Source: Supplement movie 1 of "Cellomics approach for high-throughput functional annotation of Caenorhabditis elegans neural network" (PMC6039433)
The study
The authors make a library of transgenic C. elegans hermaphrodites in which a brief heat shock induces Cre recombinase, so that a random subset of neurons, different in each animal, produces the light-activated channel ChR2 fused to GFP. They then test how individual animals behave under blue light, using egg laying as the model behaviour.

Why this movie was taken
It belongs to the egg-laying assay. A single adult is filmed under a stereomicroscope on an agar plate without bacteria, for 30 s according to the methods, with blue light switched on and off at 5 s intervals. The printed label (Light OFF / Light ON) gives the light state. The image is greyscale transmitted light; no fluorescence is shown, and filters keep the blue light from reaching the camera. Assays were run with or without all-trans retinal, the cofactor ChR2 needs; the caption does not say which condition or which kind of individual this is. No scale bar or clock is given.

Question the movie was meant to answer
Does this animal lay eggs during filming, and if so, how does the timing relate to the light state?

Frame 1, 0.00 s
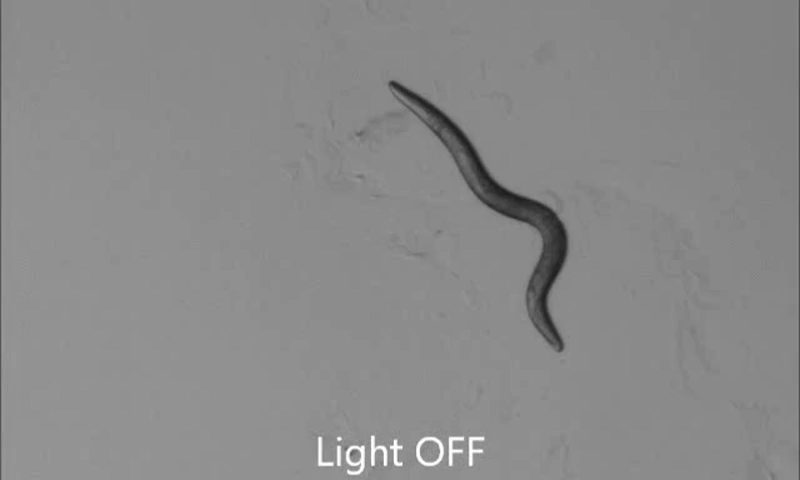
The animal is an adult hermaphrodite whose egg-laying circuit stores fertilised eggs in the uterus and releases them through the vulva, on the ventral side at mid-body. From other work, the paired HSN motor neurons release serotonin and neuropeptides that make the vulval muscles excitable, VC neurons add acetylcholine, and the muscles contract to push eggs out. Laying normally comes in short bursts separated by long quiet periods, and it is suppressed without bacteria, so this food-free plate should give a low baseline. Blue light would depolarise whichever neurons carry ChR2, provided retinal is present; if these include HSN, or neurons that excite it, eggs could emerge within seconds of the light coming on. Neither the labelled neurons nor the retinal condition is known here.

At this moment the light is off and the circuit shows no output: no egg lies beside the mid-body or on the nearby agar. The body holds alternating dorsal and ventral bends, the posture that opposed body-wall muscle contractions produce in crawling, although one frame cannot show movement. Both ends taper to about the same width, so head and tail cannot be told apart from shape alone. The dark trunk reflects dense intestine and gonad, which hide any eggs in the uterus.

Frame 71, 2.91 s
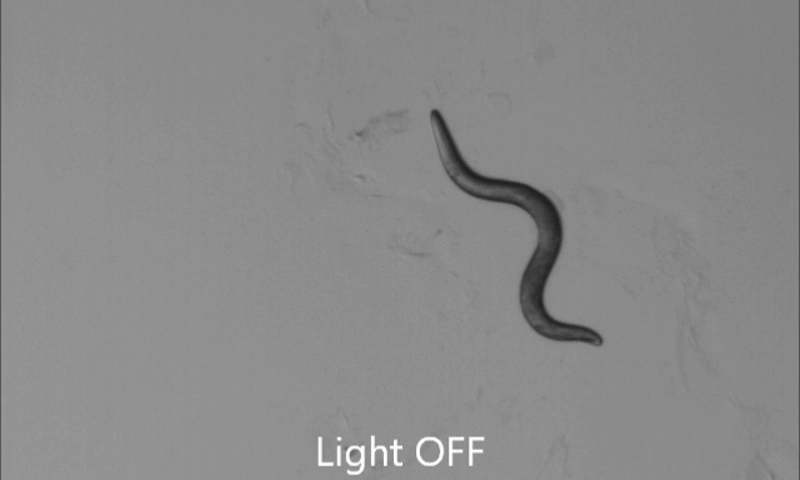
With the light still off, the motor system goes from a near-pause to crawling toward the end nearer the bottom of the frame, probably a spontaneous reversal. For about the first 1.5 s the trunk barely advances while the opposite tip swings repeatedly from side to side. Such independent tip movements are typical of the head during foraging, so that end is probably the head, although the two ends are hard to tell apart here. The other end then starts to bend and leads; the rest of the body follows along nearly the same path, bends passing from the leading end toward the swinging tip.

From other work, this backward pattern is driven by AVA-type command interneurons and A-class motor neurons, and reversals are common in worms recently taken off food. Light cannot have triggered this one. No egg has appeared along the body or on the agar it has left, so the baseline remains quiet.

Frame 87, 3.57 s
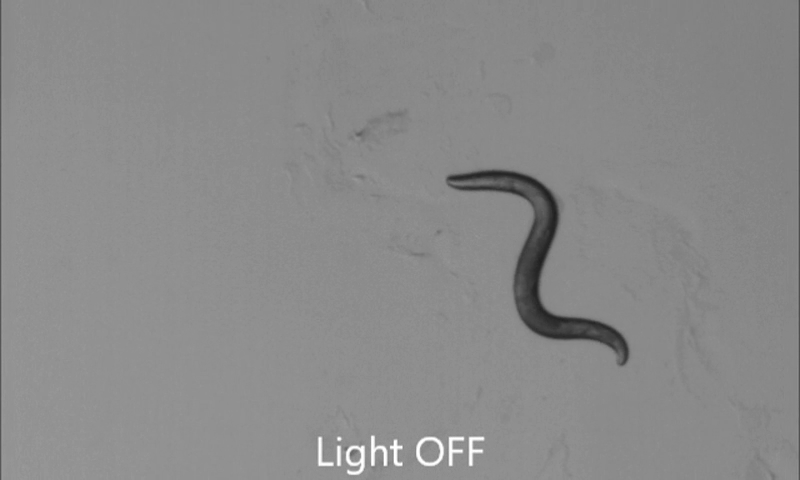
The worm continues crawling toward its lower end, so the movement begun in the last interval is now a sustained run. The two mid-body bends stay almost fixed on the agar while the trunk slides through them, which means that, relative to the body, they travel from the leading end toward the trailing one. The leading tip meanwhile curls into a new bend, and the trailing end is drawn in along roughly the path the trunk took. Body-wall muscles are therefore still contracting in sequence, probably with each segment coupled to the next by stretch-sensitive motor neurons.

This fits the reversal proposed earlier, but the leading tip's active curling would also fit a head steering forward, driven by B-class motor neurons. Head and tail remain unsettled.

The light is still off, so ChR2 cannot be driving this movement. No egg appears beside the trunk or on the vacated agar, and the pre-stimulus baseline remains without laying.

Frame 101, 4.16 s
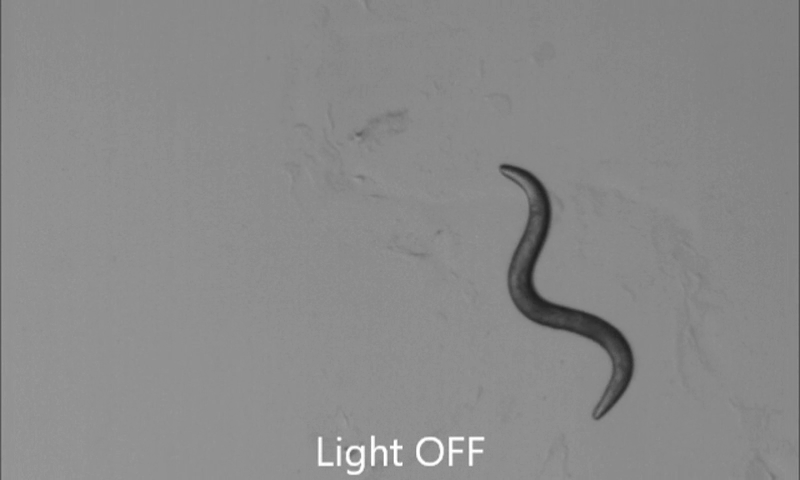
The worm keeps crawling toward its lower end, advancing roughly one sixth of its body length in about 0.6 s. The motor circuit is now laying down a new bend: muscle on one side of the leading end contracts and hooks the tip sharply, then the tip straightens and extends while the curvature it began broadens into a full body bend. The mid-body bend stays nearly fixed on the agar as the trunk slides through it, and the trailing end is drawn along the curve ahead of it. This shows that each wave starts at the leading end and passes backward, probably handed on by stretch-sensitive coupling between segments.

The hook and release could be head steering in forward crawling or tail bending in a reversal, so the direction remains unresolved.

No egg appears beside the trunk or on the track. With the light still off, the run continues without ChR2 drive, and egg laying remains silent.

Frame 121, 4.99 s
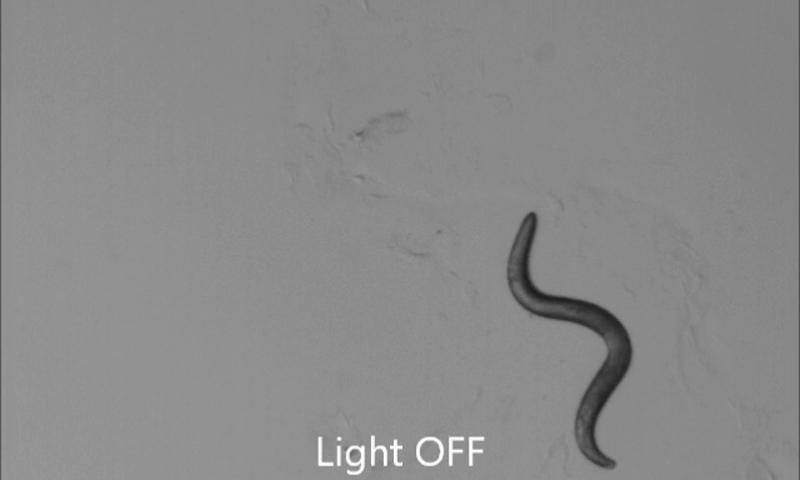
The animal keeps crawling toward its lower end, and the evidence now favours a reversal, with the head trailing. The trailing tip first swings sideways from its hooked position within about 0.1 s, leaving the track, and only then is drawn after the trunk. Such independent movement suits the head, whose muscles are separately controlled. A faint transverse band also lies roughly a fifth of the body length behind that tip, perhaps where the pharynx meets the intestine. Shape does not help, because the two ends taper to almost the same width; the leading end would be the tail.

From about 4.6 s the leading tip curls to the opposite side, starting the next half-wave, while the mid-body bends stay nearly fixed on the agar. Alternating contraction of dorsal and ventral muscle, probably paced by A-class motor neurons, therefore continues at about a quarter of a body length per second.

No egg has appeared beside the trunk or on the vacated agar. With the light still off, the first dark period, due to end at about 5 s, gives a baseline of active locomotion without visible laying.

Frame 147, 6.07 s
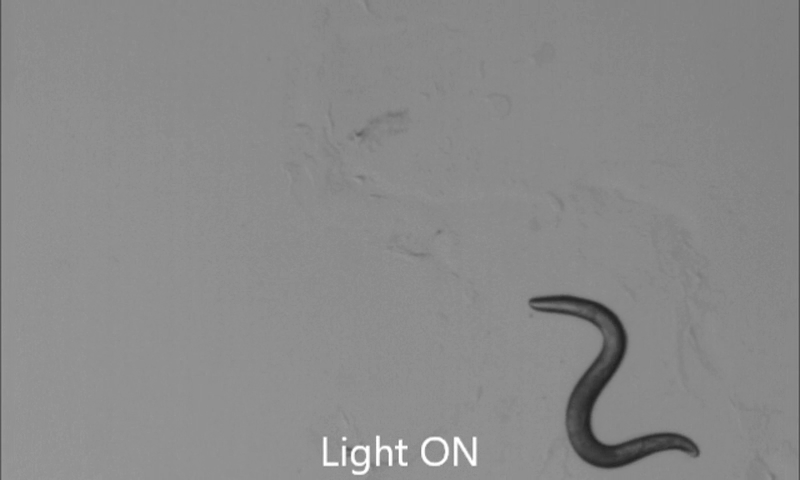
Blue light comes on between 5.15 and 5.36 s, but the motor pattern continues much as before. The leading end advances at a similar pace on both sides of the switch, while the bends stay nearly fixed on the agar and pass along the body. By 6.07 s the leading tip starts curling the other way for the next half-wave. With no visible freezing or body-wide shortening, there is no sign that ChR2 is strongly driving many motor neurons at once. The cells carrying it may lie outside this circuit, or retinal may be absent.

The trailing tip hooks, then swings through a wide angle from about 5.5 to 5.9 s, leaving its track. It was already hooking in the dark, so the swing need not be a light response. Its independence, and the band persisting behind a paler, possibly pharyngeal region, further support a trailing head and a reversal.

No egg is visible beside the trunk or on vacated agar. Less than a second of light is too short to rule out a delayed response.

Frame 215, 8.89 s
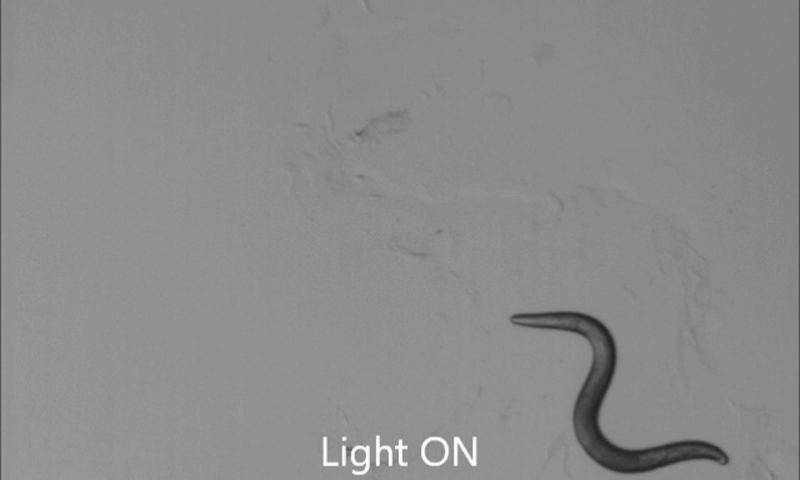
The motor circuit reverses its direction of travel under the light. Until about 7.5 s the animal keeps backing away and its leading end slips out of view. By 7.94 s progress has stalled, and by 8.43 s the formerly trailing end is leading as the trunk slides back along nearly the same bends. This is probably the end of the reversal, with control passing from AVA and A-class motor neurons to AVB and B-class neurons that drive forward crawling.

The presumed head hooks and swings straight before the turnaround, then bends to the side and extends ahead. The pale, probably pharyngeal region behind its tip supports this polarity.

The switch comes over 2 s after light onset. Reversals end spontaneously, so ChR2 drive or native blue-light sensing through LITE-1 is possible but unproven. No egg appears around the mid-body, which stays in view, or on the visible agar.

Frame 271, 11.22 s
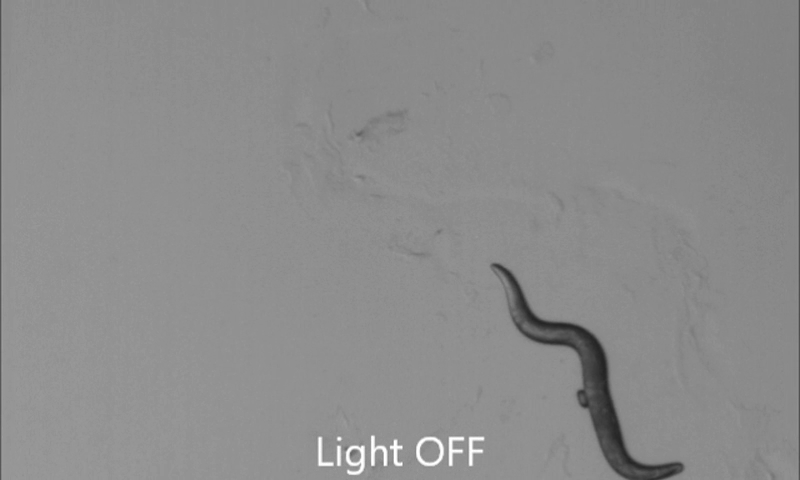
The egg-laying circuit has now produced its first visible output: one egg starts to bulge from the flank at 10.72 s and is fully out by 10.80 s, about 0.3 s after the light goes off (about 10.4 s). It emerges just over half a body length behind the presumed head tip, where the vulva lies, marking that flank as ventral. So quick an exit indicates a strong vulval muscle contraction. At 11.22 s the egg still lies beside the trunk.

Forward crawling slows from about 9.7 s, while the light is still on and roughly 1 s before the egg appears, and nearly stops until after release. In other work, locomotion begins to slow about 1 s before egg release as VC activity rises (PMC5142809), so VC neurons may explain this pause; light-off cannot have started it.

The egg appears about 5.5 s after light onset. In other work, HSN calcium peaks about 2 s before release (PMC5142809), so HSN, if it drove this egg, was probably active during the light, whether through ChR2, indirect excitation or by chance. Relief of inhibition at light-off remains possible, as does a spontaneous event; one egg cannot separate these.

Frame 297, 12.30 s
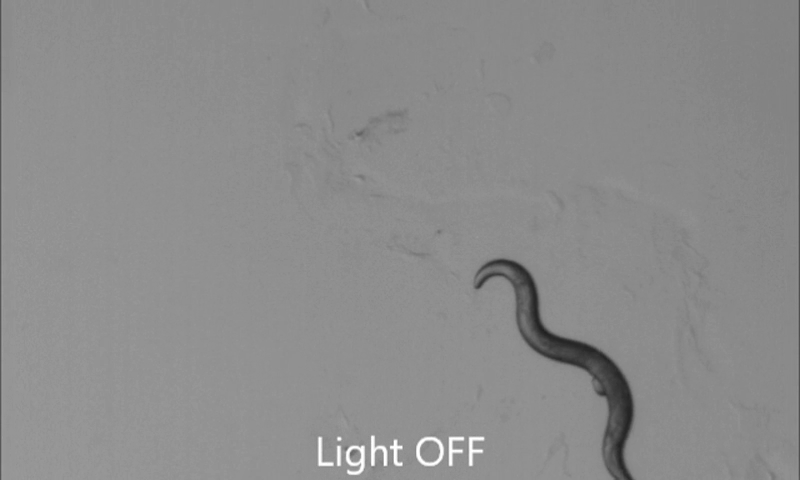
The forward locomotor circuit is speeding up again after the egg-laying pause, to about a tenth of a body length per second, more slowly than in the earlier run. The trunk hardly moves until about 11.5 s, then slides forward by nearly a tenth of a body length by 12.30 s, the tail following out of view. Ventral muscle in the presumed head curls it steadily toward the egg-bearing side, starting a new half-wave, and an older ventral bend passes back to the vulval region.

The egg is dragged along by the moving flank but does not keep up: it slips from about 0.55 to about 0.62 of the body length behind the head, into the hollow of the ventral bend. It is therefore free of the vulva and held only loosely, probably by surface fluid. In other work, vulval muscle activity is timed to body bends, yet no clear second egg emerges as this bend arrives; one hidden behind the first cannot be excluded.

The light has been off for about 2 s. Crawling recovers some 0.7 s after egg release, which fits brief slowing through VC neurons but would also fit an ordinary pause. So far, the output is a single egg.

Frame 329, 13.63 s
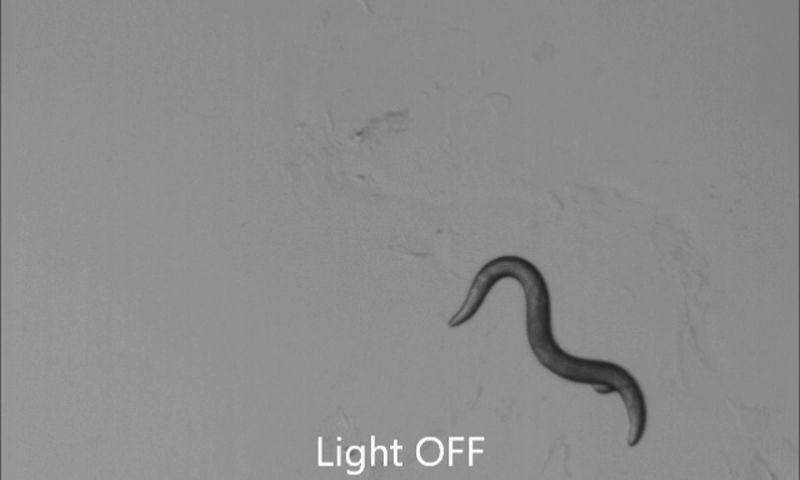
The animal now leaves its egg behind, which completes the deposition that began about 2 s earlier. From 12.30 s the egg stays almost fixed on the agar, turning to lie along the flank, while the trunk slides forward by roughly one-sixth of a body length and the tail comes into view. The egg therefore shifts from just behind mid-body to beside the rear quarter of the worm, as its loose hold on the flank gives way. The vulval region is now well ahead of it with a clear flank, making a hidden second egg there unlikely.

Forward crawling continues with its bends nearly fixed on the agar. The presumed head deepens its ventral curl until about 13.17 s, then swings dorsally and extends as dorsal muscle probably takes over. This fits B-class-driven waves and recovery from the pause.

With the light off for over 3 s, the vulval muscles show no further output. Eggs within one natural active phase are typically about 20 s apart (PMC2887794), so a single egg this soon does not rule out a burst.

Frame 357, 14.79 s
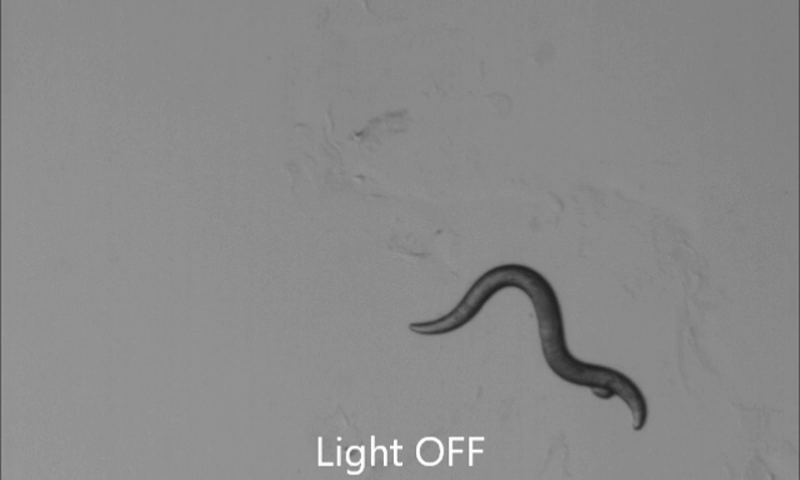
Forward crawling slows again toward the end of the dark period, although the head goes on steering. Dorsal muscle probably drives the presumed head, which straightens from its ventral curl and swings quickly to the dorsal side between 14.00 and 14.21 s. The old ventral bend behind it opens and widens. The body advances by only about one-fifteenth of its length, mostly before 14.2 s, and then creeps.

This slowing comes with no new egg. It therefore weakens my earlier link between the first pause and egg release, because this animal off food may simply crawl intermittently.

The egg stays essentially fixed on the agar beside the posterior trunk. A tiny speck uncovered next to the ventral mid-body is far too small to be an egg. The total is still one egg more than 4 s after light-off; since eggs in a natural burst are usually many seconds apart, this gap alone says little about whether laying has ended.

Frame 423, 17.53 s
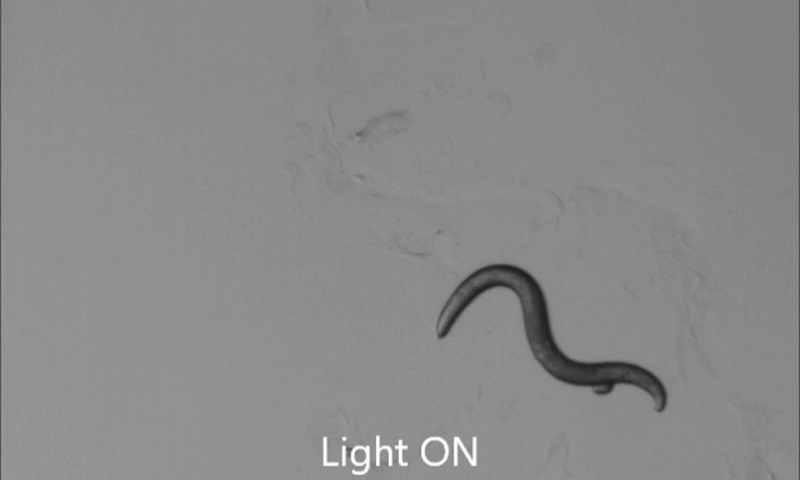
The motor circuit switches back to reverse under the second light pulse, while the egg-laying circuit stays silent. Blue light comes on at about 15.6 s, and for more than a second the animal stays near a standstill, creeping a few hundredths of a body length, so onset has no immediate effect. The head is bent dorsally, straightens briefly at 16.62 s and then hooks sharply dorsal by about 16.95 s. From about 17.05 s the animal abruptly backs up, the tail extending past the egg and the head pulled back and swung to the ventral side, and by 17.53 s it has retreated by roughly an eighth of its length. Control has probably passed from AVB and B-class neurons to AVA and A-class neurons.

This reversal begins about 1.4 s after onset. It could be native blue-light avoidance through LITE-1, slow ChR2 drive or chance. Because the first pulse was followed by the opposite switch, from backward to forward, light does not impose one direction here.

The old egg stays fixed on the agar beside the rear trunk, and no second egg appears near the ventral mid-body about 2 s into the pulse. The first egg came later than this, after its pulse ended, so a delayed response remains possible.

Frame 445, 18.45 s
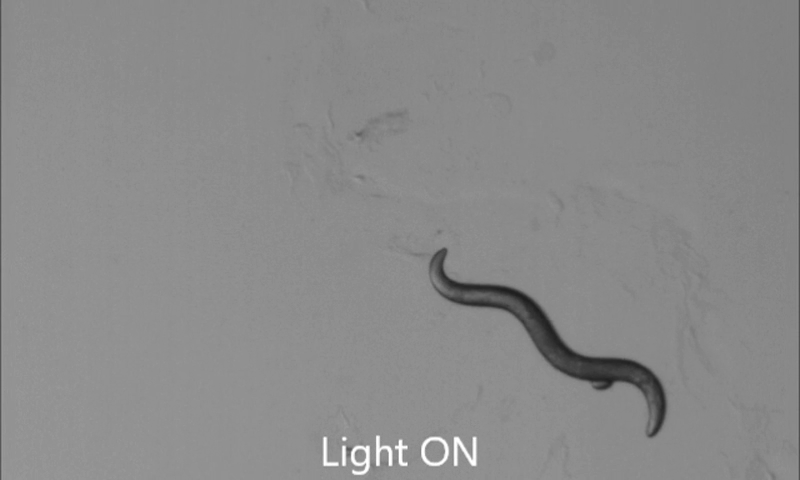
The head motor system now swings hard from ventral to dorsal while the reversal fades. The tail backs away by well under a tenth of a body length, and its movement stops by about 18.16 s, so the retreat is brief and my proposed handover to AVA and A-class neurons may have been only transient.

Meanwhile the head straightens out of its ventral curl by about 17.99 s. The new dorsal bend shows first at the nose, then deepens into a hook as the neck's ventral bend flattens. Dorsal head and neck muscle is probably contracting while ventral muscle relaxes. A bend that starts at the nose would suit a return to forward crawling, but the trunk has not advanced, so it could equally be a head sweep during a pause.

Similar swings occurred in the dark, so this one is not evidence of ChR2 drive. After roughly 3 s of light, the ventral mid-body is clear and the old egg stays put beside the rear trunk, so the count remains one.

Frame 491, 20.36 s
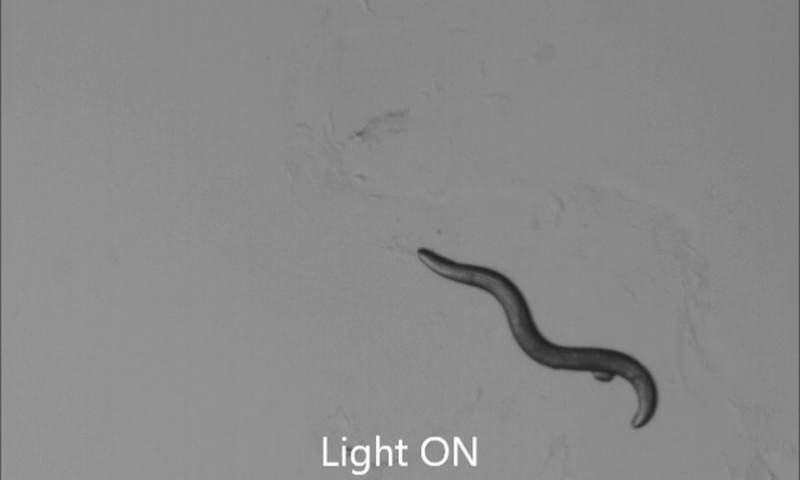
The forward motor circuit briefly regains control, then gives way to a second reversal late in the light pulse. From 18.45 to about 19.74 s the body is drawn forward past the egg by roughly one-fifteenth of its length, so the earlier dorsal hook did accompany a return to forward crawling. From about 20.03 s the tail abruptly extends backward and curls ventrally, and by 20.36 s the trunk's bends have shifted headward. This suggests renewed AVA and A-class activity.

Meanwhile the head sweeps ventrally by 19.07 s, dorsally by 19.74 s and ventrally again by 20.36 s, probably through alternating dorsal and ventral head muscle contraction. Repeated switching could reflect local search off food or blue-light avoidance through LITE-1, and does not identify ChR2 drive.

The old egg stays put until about 20.03 s, then shifts slightly with the moving flank, so it still adheres somewhat. Nearly 5 s into this pulse, no second egg is visible at the ventral mid-body. The first egg followed light-off, so the coming dark period is the informative comparison.

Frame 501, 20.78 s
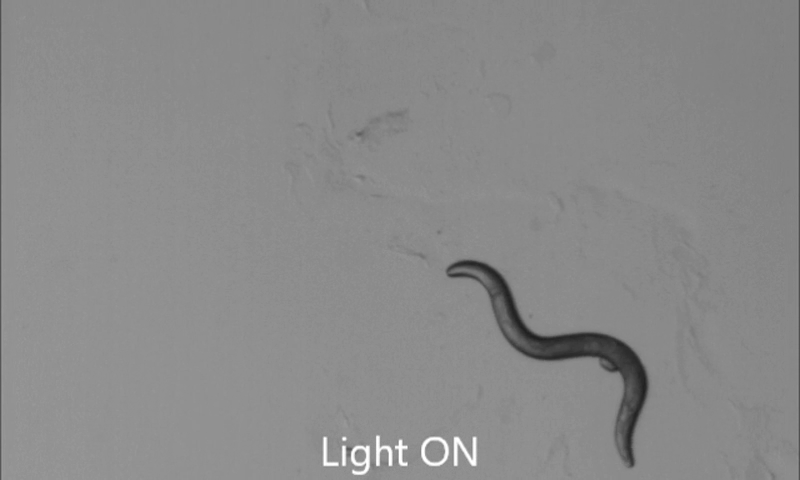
The second reversal is now a real retreat: the trunk slides backward past the old egg by nearly a tenth of a body length in about 0.4 s, fast until 20.57 s and then more slowly. The tail releases its ventral curl and extends, then its tip begins to bend dorsally, starting the next half-wave. This tail-first pattern fits A-class motor neuron drive under AVA. Meanwhile the head is drawn back and curls ventrally, and the sharp band behind its paler region, probably the pharynx–intestine junction, further supports the head assignment.

The egg moves only slightly, apparently nudged or carried by the flank, while the body backs over its position. This brings the vulval region closer to it again, so an egg near the vulva here is not a new one.

Blue light is still on, more than 5 s into the pulse. The vulval muscles have released no visible second egg, so the count remains one.

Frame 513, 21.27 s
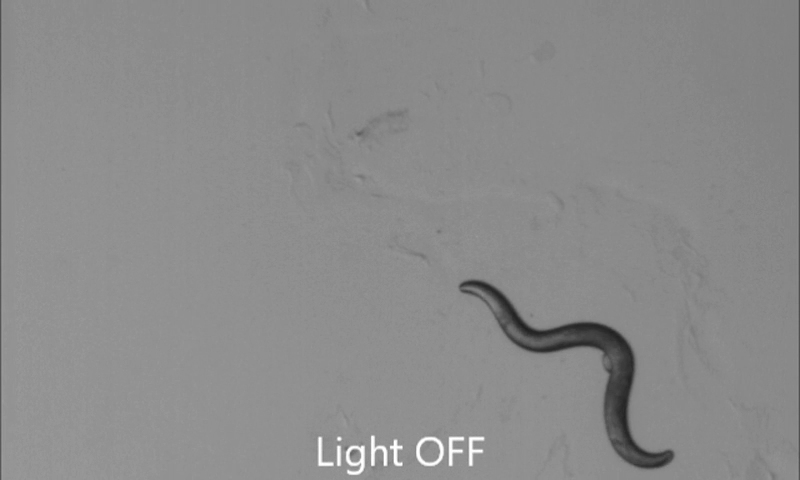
Reversal carries on through the end of the second light pulse, so whatever started it does not need continued light to persist. Blue light goes off between 20.78 and 20.86 s, and over the next 0.4 s the body backs up by roughly another tenth of its length without a visible pause. The tail's slight dorsal bend deepens into a full hook and leads, while the head is drawn back and loosens its ventral curl. This fits A-class motor neurons passing a wave from tail toward head.

The old egg stays nearly fixed on the agar, turning to lie along the ventral flank as the trunk slides over its position. It now sits close to mid-body again, but this is the worm returning to it. No second egg is visible, although after the first pulse the egg was fully out about 0.4 s after light-off, and this dark period has only just reached that point.

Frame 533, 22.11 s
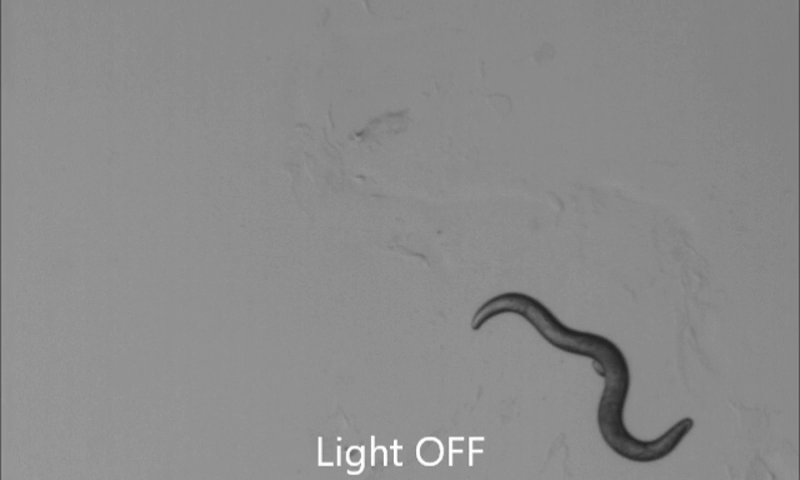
The reversal runs down in the dark, now more than 1.2 s after light-off. The tail's dorsal hook grows into a broad bend as its tip extends, but the body backs up by only about one-seventeenth of its length, mostly before 21.57 s, and has almost stopped by about 21.8 s. AVA and A-class drive, which outlasted the light, is therefore probably fading without any further change in light. At the front, the neck's dorsal bend flattens and the head curls ventrally off its earlier track, so head muscle is probably not just relaying the wave from the tail.

The old egg lies along the inside of the ventral bend, shifting slightly as the flank sweeps sideways against it. Backing has brought the worm's mid-body level with it, so the vulva is probably close by, and a new egg tucked under the flank could be missed. Still, no second egg is visible, and the delay at which the first appeared after light-off has passed. Release at light offset has therefore not visibly repeated, which weakens, but does not exclude, a link to light.

